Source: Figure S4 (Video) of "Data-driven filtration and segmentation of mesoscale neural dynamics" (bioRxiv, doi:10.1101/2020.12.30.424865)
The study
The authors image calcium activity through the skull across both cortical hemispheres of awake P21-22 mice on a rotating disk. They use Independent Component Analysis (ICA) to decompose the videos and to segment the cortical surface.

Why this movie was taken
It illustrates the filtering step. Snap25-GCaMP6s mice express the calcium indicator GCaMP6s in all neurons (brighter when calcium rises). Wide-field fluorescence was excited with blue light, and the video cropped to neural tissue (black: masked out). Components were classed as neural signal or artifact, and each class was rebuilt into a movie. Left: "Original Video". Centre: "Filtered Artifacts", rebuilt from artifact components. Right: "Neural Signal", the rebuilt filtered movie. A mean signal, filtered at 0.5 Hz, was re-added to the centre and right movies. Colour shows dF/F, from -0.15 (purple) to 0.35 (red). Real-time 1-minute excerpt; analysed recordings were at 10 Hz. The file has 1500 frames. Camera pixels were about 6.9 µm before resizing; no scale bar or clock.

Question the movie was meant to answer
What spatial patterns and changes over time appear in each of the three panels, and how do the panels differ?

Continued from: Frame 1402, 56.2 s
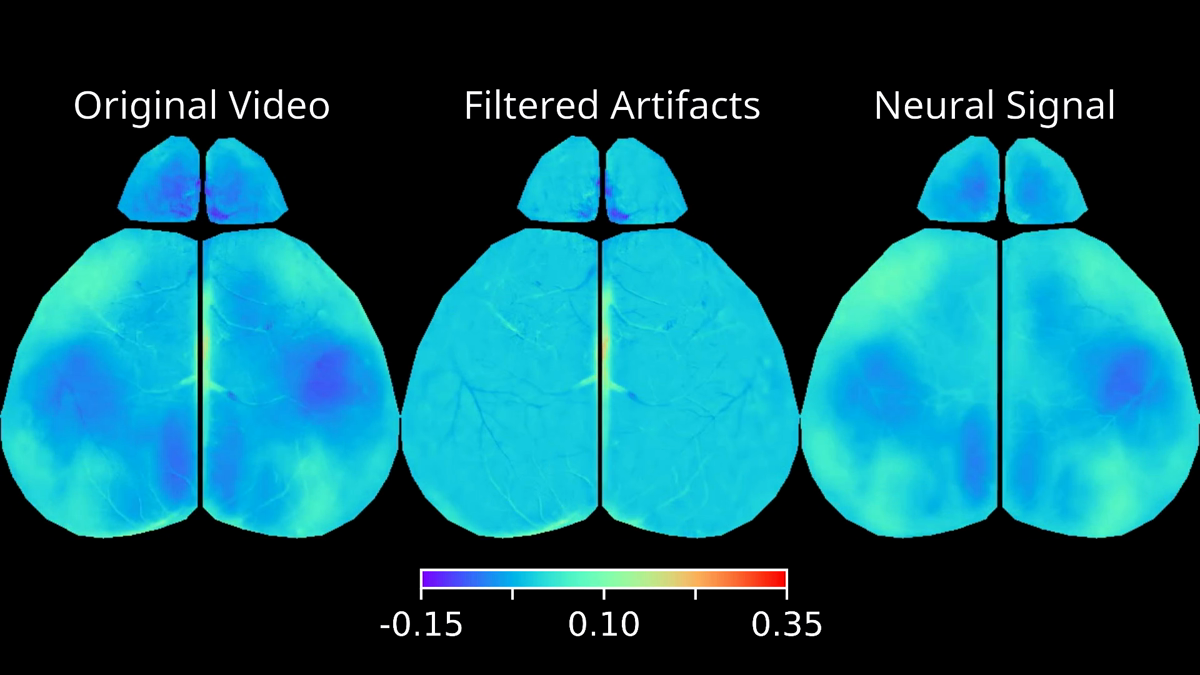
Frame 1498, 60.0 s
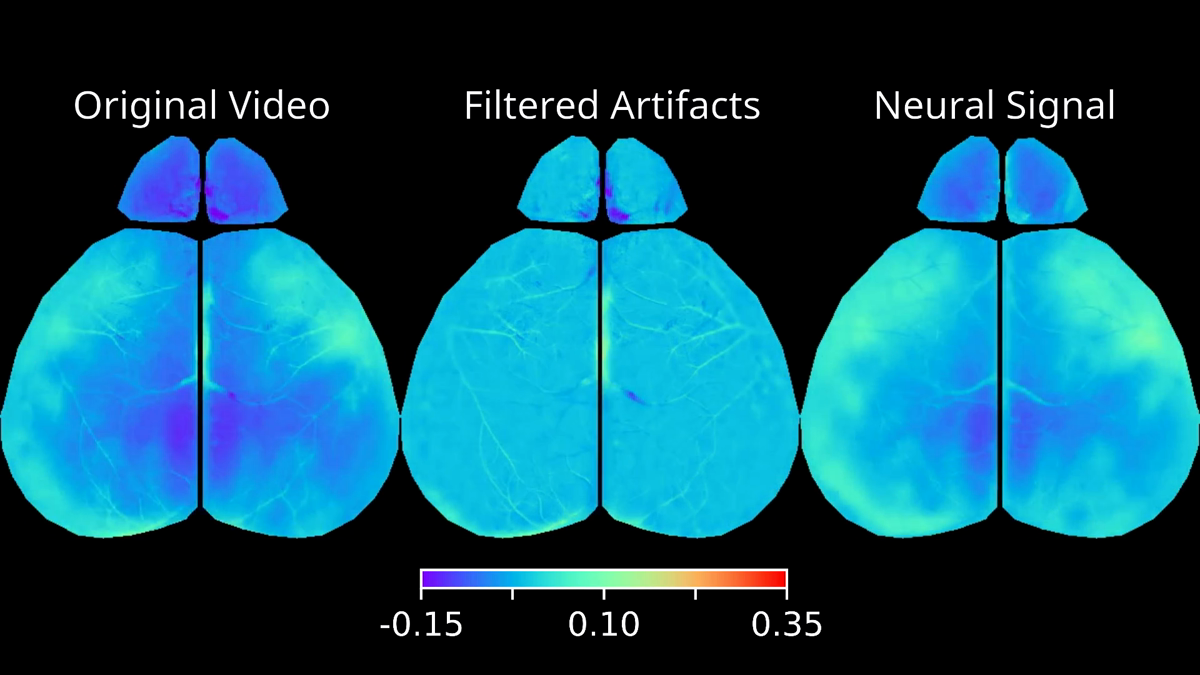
The cortex runs one more full cycle, from visual through medial-parietal back to frontolateral activity. At 56.8 s frontal and lateral cortex plunges on both sides while visual cortex stays active, more strongly in one hemisphere. Visual activity fades by 57.4 s, leaving a posterolateral focus on the opposite side. Parietal cortex then recruits, and by 58.7 s a medial strip including retrosplenial cortex joins paired parietal foci and lateral domains around visual troughs. Activity shifts toward medial frontal cortex by 59.2–59.4 s; by 60.0 s retrosplenial cortex is lowest and frontolateral cortex raised, much as at 7.0 s. Such recurrence suggests a limited set of network states, probably selected by thalamocortical or arousal drive.

The neural panel keeps this sequence but lifts the 56.8 s trough and bulbs through mean filtering.

Artifact vessels are dark over low frontal cortex at 56.8 s and bright over active frontal cortex at 60.0 s; light frontal traces in the neural panel at 56.8 s support misassigned neural signal. The midline at 58.7 s outshines its surroundings in the original, and the central-vein segment that darkened after the large bout is still dark at 60.0 s, so a lasting change in blood volume or brain position adds to it.

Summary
The awake cortex moves through brief, mostly bilateral network states, interrupted by two large cortex-wide bouts. Neurons in linked areas raise calcium together, probably under shared thalamocortical, callosal or arousal drive, while blood vessels and possible brain movement add their own signal. Frontolateral cortex, probably motor and anterior somatosensory, is raised at 0.0 s and gives way to medial and posterior activity by 1.1 s. The first bout starts at 2.4 s in medial-parietal cortex, probably hindlimb and trunk, peaks across the cortex at 4.8 s (about 0.19 dF/F) and ends by 7.0 s. The second runs from 34.4 to about 40 s and peaks near 0.22. Both start with a step-like venous-sinus flare and are followed by troughs, near 8 and 42 s. Between and after them, shorter states follow within a second: posterior bursts at 15.4 s (lopsided) and 31.0 s (symmetric), joint frontolateral and visual activation at 22.4 s, a frontolateral burst at 50.3 s and a one-sided visual burst at 55.0 s. Frontolateral and visual cortex sometimes alternate and sometimes rise together, so they form no fixed see-saw. Mirror areas share timing more than amplitude: coupling is tightest in retrosplenial and frontal cortex and looser in parietal and posterolateral cortex. In other mice too, ongoing bilateral activity is strongest near the midline (PMC6510533).

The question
The movie answers this clearly for the spatial patterns and partly for how cleanly the sources separate. The original mixes shifting cortical domains with vessels and sinus flares (35.0 s). The artifact panel holds a branching vessel tree and midline and posterior sinus signal over nearly uniform parenchyma, which rises and falls with the re-added mean (12.0, 22.4 s). The neural panel keeps the regional domains and their asymmetries (15.4, 22.4 s), removes most of the flare (35.0 s), and loses slow global rises and troughs (37.0, 42.2 s), because only fast changes of the mean were put back. Vessel traces remain in it, often inverted (35.0 s) and sometimes not (12.0 s). Without haemodynamic or motion recordings, the sources of these signals are unproven.

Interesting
1. Medial-parietal activation and sinus flares start together at about 2.4 and 34.6 s. At 37.0–37.5 s the midline flare falls steeply while parietal activity stays high, and afterwards one midline margin stays bright and a central-vein segment dark to the end. Body movement might drive sensory input and also displace the brain or shift venous blood. I am confident of the pairing and the lasting change, unsure of the cause. Film the limbs and disk while measuring 530 nm reflectance and brain displacement, then compare onsets.

2. Paired areas trade dominance: visual foci after about 4.3 s, parietal domains between 35.0 and 36.0 s, visual cortex at 15.4 and 55.0 s in opposite directions. Lateralised input or callosal competition could explain this. The asymmetry is clear, its cause speculative. Quantify lead and amplitude across bouts, then silence one hemisphere or callosal axons.

3. Vessel brightness in the artifact panel follows local activity within a frame or two, for example at 10.7 and 31.0 s, with opposite neural-panel traces. In the original, vessel contrast drifts slowly and mostly ignores these swings, so they largely cancel between panels. I am fairly sure this is neural signal misassigned to artifact components. Genuine vascular or motion changes are the ones the original also shows (19.8, 35.0 and 37.0–38.0 s). Repeat in GFP mice or with calcium-independent excitation, and test ICA on simulated signal with vessel masks.

